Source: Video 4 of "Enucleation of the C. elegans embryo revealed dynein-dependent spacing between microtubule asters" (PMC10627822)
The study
The authors use genetics to make C. elegans embryos without chromosomes or nuclei but with centrosomes, by mating emb-27(g48ts) males (sperm lacking chromosomes) with klp-18(RNAi) hermaphrodites (oocytes that can lose all theirs into the polar body). They then track centrosome positions and test which forces act on them.

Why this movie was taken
It is the enucleated embryo, without further knockdown, for comparison with control and zyg-12(RNAi) embryos. γ-tubulin (centrosomes), histone H2B (chromosomes, including those in polar bodies) and a PH domain (cell membrane) are all tagged with GFP, so everything appears in one grey channel. Each frame is a z-maximum projection, 1 min apart. The period filmed corresponds to the two-cell stage of control embryos. Time 0 is when a representative sister pair of centrosomes was first detected; yellow arrows mark that pair in the first five frames. The clock reads hours:minutes (00:00 to 00:38). Scale bar 10 µm.

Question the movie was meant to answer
Without a nucleus or spindle, how do centrosomes move over time, and what happens to the distances between sister and non-sister centrosomes?

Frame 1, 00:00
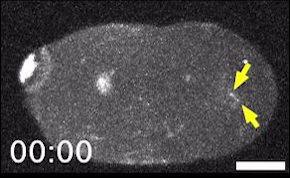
This is a one-cell-wide C. elegans embryo running its centrosome cycle without a nucleus. Normally the sperm supplies centrioles, which duplicate and recruit γ-tubulin to nucleate microtubule asters. ZYG-12 and dynein tether the asters to the nuclear envelope and help sister centrosomes separate around the nucleus, and the spindle then links them while cortical and cytoplasmic dynein pull. Removing the chromosomes takes away both nucleus and spindle, so the experiment asks which movements the asters can still produce with the cytoplasm and cortex.

No cleavage membrane crosses the embryo, although the control movie already shows a complete one between two nucleated cells at this time; a shallow surface indentation could be a furrow just starting or one that has failed, which a single frame cannot settle. H2B is intensely concentrated in a polar body at one end, probably the anterior, and no chromatin mass or nuclear outline is evident inside the cytoplasm. Toward the opposite end, the arrowed sister centrosomes have just become resolvable, two faint γ-tubulin points under 2 µm apart. The anterior half instead holds one larger, ragged focus, probably the non-sister centrosome's pericentriolar material, still expanded or dispersing after the previous mitotic cycle, with its own sisters not yet distinguishable. The non-sister sites lie roughly 27 µm apart, so the previous cycle has apparently already separated them widely without a spindle.

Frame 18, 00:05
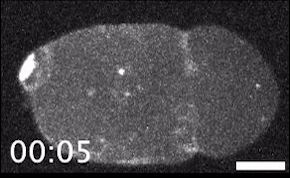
The sister centrosomes at the posterior separate without a nucleus to travel around: their γ-tubulin points stay about 2 µm apart for the first two minutes, then part steadily to roughly 7 µm while moving several micrometres toward the posterior cortex. A control pair in the companion movie, separating around a nucleus, parts at nearly the same pace (about 5 µm by 00:04), so the nuclear surface is not needed for this step. Cortical or cytoplasmic dynein pulling on the two asters, or cortical flow, could drive it; the movie alone cannot tell which. The anterior focus shrinks from a ragged cloud to a compact bright point, consistent with pericentriolar material disassembling at mitotic exit. A fainter point about 5 µm away by 00:05 is probably its sister. Because this focus also shifts posteriorly, the non-sister distance barely changes, at about 28 µm.

The surface indentation is an advancing furrow: it deepens, moves about 4 µm posteriorly, and PH-labelled membrane extends inward from both sides between the centrosome pairs. C. elegans embryos lacking centralspindlin still furrow according to aster position [PMC9799973], so the asters probably place this furrow without a spindle midzone, but complete closure is not evident here.

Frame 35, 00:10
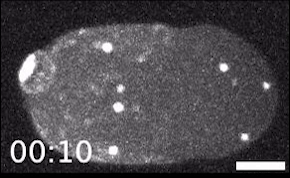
The centrosomes mature and scatter as the furrow fails, as if the cytoplasm were entering mitosis with no chromatin to assemble a spindle on. The arrowed sisters keep parting, to about 9 µm at 00:06. One of them then elongates and becomes two foci by 00:07; measured from its brighter, inner member, the pair is about 11 µm apart at 00:07–00:08 and 16 µm at 00:09. A control pair keeps pace to about 12 µm but is then held on either side of its chromosomes. Other foci emerge from near-background as existing ones brighten, consistent with renewed γ-tubulin recruitment, giving four at each end by 00:10, one posterior one very dim. That exceeds one sister pair per site: centrosomes lying close together may have come apart, or an extra duplication, extra sperm centrioles or pericentriolar fragmentation may have added foci.

The main anterior pair widens from about 6 to 18 µm by 00:09, its members moving apart toward opposite lateral cortices, then one returns inward and the gap falls to about 13 µm. The two clusters do not mix. Cortical pulling is a plausible cause, though unproven here. PH-labelled membrane nearly spans the embryo until 00:08, then withdraws within two minutes, perhaps because no spindle midzone stabilises it.

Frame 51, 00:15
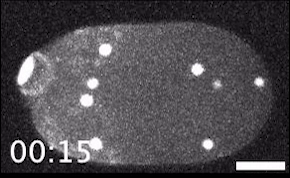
The centrosomes keep maturing but show no sign of assembling into a spindle. Most γ-tubulin foci grow larger and brighter, consistent with mitotic pericentriolar material build-up continuing without chromatin. The dim posterior point persists beside the inner posterior focus and travels with it, about 4–5 µm away, so each cluster keeps four foci. That symmetry favours an extra duplication round, or extra centrioles delivered by sperm from a defective meiosis, over random fragmentation, though the dim one may be a fragment or lie deeper.

Both clusters drift about 4 µm anteriorly in uneven steps, so their separation stays near 26 µm. One posterior focus travels over 7 µm along the lateral side, while the focus nearest the posterior tip and one lateral anterior focus barely move. Uniform cytoplasmic flow therefore cannot explain everything; local dynein pulling or cortical anchoring probably contributes. The two central anterior foci approach and part between about 3 and 6 µm without net separation, as expected if no nucleus or spindle fixes their spacing. The surface indentation has smoothed out and no membrane crosses the embryo, so the two clusters probably share one cytoplasm.

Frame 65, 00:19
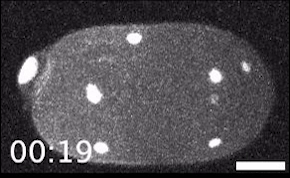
The centrosomes appear to move from mitotic build-up toward mitotic exit, the posterior ones first. Until 00:17 the bright γ-tubulin foci stay round, but the one nearest the posterior tip elongates at 00:18, and by 00:19 the lateral posterior focus is clearly flattened while the two lateral anterior foci only begin to widen, each roughly parallel to the adjacent cortex. In normal one-cell embryos, cortical pulling similarly deforms weakening pericentriolar material as it breaks apart [PMC5829501]. That probably applies here, though newly separating centrioles could also elongate a focus.

The posterior-tip focus, nearly still until 00:17, then slides about 4 µm along the cortex, so any anchoring was temporary. One lateral anterior focus travels over 6 µm posteriorly and cortexward, with one backward step. The two central anterior foci alternate between about 3 and 7 µm apart, then coincide by 00:19, perhaps only in projection. The dim posterior focus no longer keeps a steady distance from its neighbour: their gap varies from 3 to over 8 µm. The two clusters nevertheless remain about 24 µm apart.

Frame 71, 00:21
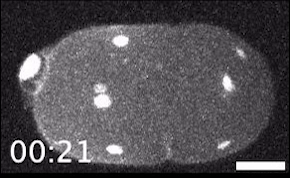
The cytoplasm now looks to be in mitotic exit, as pericentriolar material breaks down while a second furrow begins without a spindle. The posterior γ-tubulin foci lead: the two near the lateral cortices become thin and weak, the inner one stretches, and the faintest disperses into a haze at 00:20 and is no longer distinguishable by 00:21. Anterior foci mostly stay large. In normal one-cell embryos, too, posterior pericentriolar material disassembles faster than anterior, partly because cortical pulling is stronger there [PMC5829501]; that asymmetry could persist here, though the posterior foci were also smaller to begin with.

The two central anterior centrosomes part again to about 3 µm, so they had overlapped rather than fused; one fades abruptly at 00:21. The lateral anterior pair slides nearly 3 µm in opposite directions, the first anteriorly and the second posteriorly, which argues for local pulling over uniform flow.

By 00:21 PH-labelled membrane folds inward from one side, with a slight dent opposite, between clusters still about 24 µm apart. Aster-positioned contraction is likely.

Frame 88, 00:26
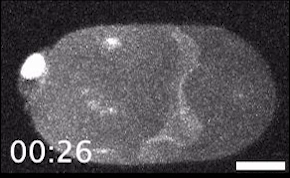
The embryo completes its mitotic exit and extends a second partition between the centrosome clusters. The furrow starts asymmetrically: PH-labelled membrane advances mainly from one side at 00:22, the opposite side joins by 00:23, and the sheet spans the embryo by 00:24. It is still there at 00:26, going further than the first furrow, but it buckles into lobes from 00:25, and by 00:26 an arch of membrane stands at one lateral side. Uneven cortical tension, excess membrane or a further furrow could cause this. The cytoplasm just posterior to the sheet is dimmer than that just anterior, which suggests separate compartments, but in projection I cannot tell whether the sheet has sealed.

Pericentriolar material disassembles in the posterior first: the two lateral foci are almost gone by 00:24 and the inner one by 00:26. The central anterior pair, overlapping at 00:22, breaks into dim fragments about 6 µm long, while the lateral anterior foci flatten along the cortex and last longest. This supports pulling-assisted breakup, with larger foci taking longer to dissolve. Normally AB divides about 2 min before P1 [PMC7859328], so inherited AB–P1 timing explains this order poorly. The clusters stay apart, at about 28 µm between their inner foci.

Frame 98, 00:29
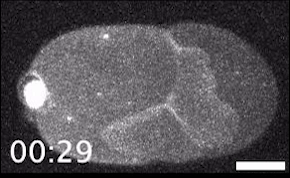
The embryo leaves mitosis with compact centrosomes moving apart and a partition that persists into the next cycle. The central anterior γ-tubulin fragments are not mere debris: three persist as small points, and their outer span grows from about 7 to 13 µm. They probably include centriole-containing remnants separating as pericentriolar material dissolves, although the projection cannot confirm centrioles. One lateral anterior focus becomes grainy at 00:27, then a single compact point 1–2 µm closer to the cortex; the other shrinks by 00:27 to a faint point that is hard to tell from the nearby membrane. Posteriorly, two faint points about 6 µm apart are resolvable by 00:29, perhaps sisters.

Unlike the first furrow, the PH-labelled partition does not retract. An arch of it rises about 7 µm from one lateral side, either a fold or a further furrow cutting into the anterior, while the rest bulges posteriorly as a broad face-on haze against dimmer posterior cytoplasm. Continued contraction or pressure differences could shape it; sealing remains uncertain. The polar body jumps over 4 µm after 00:28, so sliding or rotation of the embryo may contribute to the last centrosome displacements.

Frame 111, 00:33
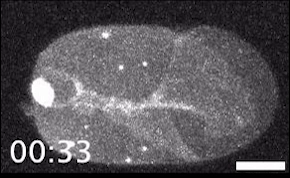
The anterior cytoplasm is being partitioned lengthwise as the centrosomes begin another maturation cycle. At 00:30 PH-labelled membrane extends from beside the polar body to the arched partition, and by 00:33 a thick ridge lies between two groups of anterior centrosomes. The arch thus becomes part of a furrow dividing the anterior compartment. Rotation or sliding also contributes, because a bright anterior lobe now overlies the dimmer posterior cytoplasm, and a control two-cell embryo tilts similarly as AB divides. The projection cannot show whether the compartments are sealed.

The ridge forms between the three central points: within the first minute one moves over 4 µm toward the far side, near the anterior pole, while the other two move away from it. Those two brighten and end about 7 µm from the ridge, half of that in the first minute. Their spacing rises from about 6 to 8 µm, then falls to 5 µm, so separation is not maintained. Across the ridge, a cortical pair under 2 µm apart at 00:30 opens to 3–4 µm; it probably descends from the fading lateral focus. Posterior foci remain faint. Late squeezing of the polar body suggests that membrane remodelling or cortical tension also reaches the anterior pole.

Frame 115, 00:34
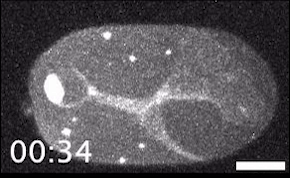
The anterior and posterior compartments shift against each other as the anterior furrow sharpens. The lateral surface notch smooths out and the PH-labelled arm beneath it fades into a broad haze, as expected if that membrane has tilted to lie face-on; furrow retraction could look similar. Meanwhile the remaining membranes sharpen into a Y around a compartment with no visible bright centrosome. Its cytoplasm is about 30% dimmer than the anterior, like the posterior cytoplasm seen before, so it is probably the posterior compartment coming into view on this side, still separated by membrane. The polar body shifts about 2.5 µm posteriorly in the same minute, which fits sliding or rotation.

The central γ-tubulin pair moves with this change: one member travels about 5 µm toward the former arm, its partner about 3 µm, widening the pair from 5 to 7.5 µm. The nearby cortical focus barely moves, while two foci across the ridge shift about 3 µm toward the polar body. Such uneven motion needs local flow or dynein pulling in addition to any rotation.

Seven bright anterior foci are visible, approaching the eight expected if four centrosomes had duplicated.

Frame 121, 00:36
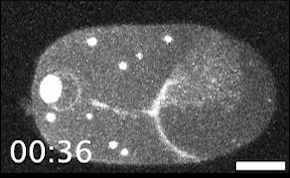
The centrosomes keep duplicating and maturing without chromatin while the anterior furrow gives way. An eighth anterior γ-tubulin focus emerges faintly at 00:35 and brightens by 00:36, reaching the number expected if four centrosomes duplicated, with four on each side of the lengthwise ridge. The focus pair beside the polar body stays about 3 µm apart until 00:35, then springs to 8 µm. The lateral pair instead closes from 5 to about 1 µm and reopens to 3 µm. Such opposite, reversible changes suggest local pulling or flow acting on each aster, with no nucleus to hold spacing.

The PH-labelled ridge narrows, then by 00:36 breaks into faint segments and loses visible contact with the membrane beside the polar body, which rounds up as if squeezing has eased. No haze replaces it, so this furrow is probably retracting. The membrane closing the far side of the Y fades differently, spreading into a haze while the transverse arc sharpens, so it is more likely tilting face-on. The dimmer posterior cytoplasm keeps its contrast with the anterior, so the transverse partition probably persists. Posterior foci stay faint, so maturation remains uneven.

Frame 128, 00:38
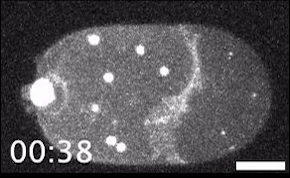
The anterior cytoplasm becomes one compartment again while its centrosomes keep maturing, and a transverse partition still separates it from the posterior. The PH-labelled lengthwise ridge fades at 00:37 and is gone by 00:38, consistent with furrow retraction. The transverse membrane changes tilt: one half sharpens into an arc reaching the lateral cortex as the neighbouring haze clears to dim posterior cytoplasm, and the other half blurs. The haze was therefore probably membrane seen face-on.

The anterior γ-tubulin foci stay large, and the smallest central one brightens. One focus moves about 5 µm inward in the last minute; another goes 5 µm anteriorly, then 2 µm back, while the lateral pair stays about 3 µm apart. Local pulling or flow fits better than rigid rotation alone. The focus that lay beside the polar body is no longer distinguishable, perhaps hidden by it, leaving seven in view.

Four small posterior foci become visible, two of them about 3–4 µm apart. The posterior has therefore kept at least four centrosomes or remnants through mitotic exit, but they remain much smaller, so maturation there probably lags. Without nucleus or spindle, local spacing fluctuates, yet the two centrosome groups still do not mix.

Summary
This embryo runs its centrosome and cortical cycle without chromosomes to build a nucleus or spindle. Asters and cortex probably still exert forces, though microtubules and dynein are unlabelled. From 00:00 to 00:05 the arrowed posterior sisters separate from under 2 to about 7 µm, while anterior pericentriolar material compacts and a furrow deepens. The sisters keep parting to about 9 µm at 00:06, when one begins to split, and its brighter member is 16 µm from the other by 00:09. The furrow retracts by 00:10 as γ-tubulin foci brighten, and each end holds four foci, scattered rather than paired by spindles. Between 00:18 and 00:29 the foci flatten, fragment or disperse, posterior ones first, consistent with mitotic exit and pulling-assisted disassembly. A second transverse partition spans the embryo by 00:24, buckles, and is joined by a lengthwise ridge at 00:30–00:33. The compartments then slide or rotate against each other. The ridge disappears by 00:38, but the transverse membrane remains, with dimmer cytoplasm behind it; separate compartments are likely, sealing unproven. From 00:30 anterior foci separate and mature again, reaching eight at 00:36, while four posterior foci visible by 00:37–00:38 stay small.

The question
Largely. Centrosomes stay mobile without a nucleus or spindle, and sisters separate at close to the control's pace. The arrowed pair measures about 2, 5, 9 and 11 µm at 00:00, 00:04, 00:06 and 00:08; a control pair around its nucleus measures about 2, 5, 9 and 12 µm. The control pair is then held by a spindle, whereas this one reaches 15–16 µm at 00:09–00:10. The main anterior pair, probably sisters, widens from about 6 to 18 µm by 00:09. Later spacing of neighbours fluctuates: the central anterior pair approaches, parts and overlaps (00:10–00:22), so separation is not always maintained. The presumed non-sister groups stay roughly 24–28 µm apart through 00:26 and never mix, even when no membrane divides them (00:10–00:20). Sister identity becomes uncertain once foci multiply, and projection hides depth. One embryo and one control cannot identify the force or the usual variation.

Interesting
1. Partitions are lost as pericentriolar material grows (00:08–00:10 and 00:35–00:38), although the transverse membrane survives the second time. Mitotic entry may relax furrows lacking a midzone. Moderate confidence in timing, low in cause. Test: image myosin and a CDK-activity reporter, and delay mitotic entry.

2. Posterior foci disassemble first (00:18–00:26), yet anterior foci mature first in the next cycle (00:33–00:38). Both fit polarity acting without nuclei: posterior material disassembles faster in normal one-cell embryos, where pulling is stronger [PMC5829501], and PLK-1 enriched in the anterior favours earlier AB division [PMC7859328]. Smaller posterior foci could also dissolve sooner. Moderate confidence in the order. Test: par-2 or par-3 RNAi, GPR-1/2 depletion, and volumetric γ-tubulin measurements.

3. Each end holds four foci at 00:10 instead of the two expected after one duplication, and the anterior four become eight. Another enucleated embryo in the paper (Video 2) shows about four in total at this stage, so the excess is not inherent to enucleation. Duplication evidently continues without chromatin; the excess could come from an extra round, extra sperm centrioles or fragmentation. Moderate confidence for the later doubling, low for the source of the excess. Test: a centriole marker such as SAS-4, with lineage tracking in full z-stacks.

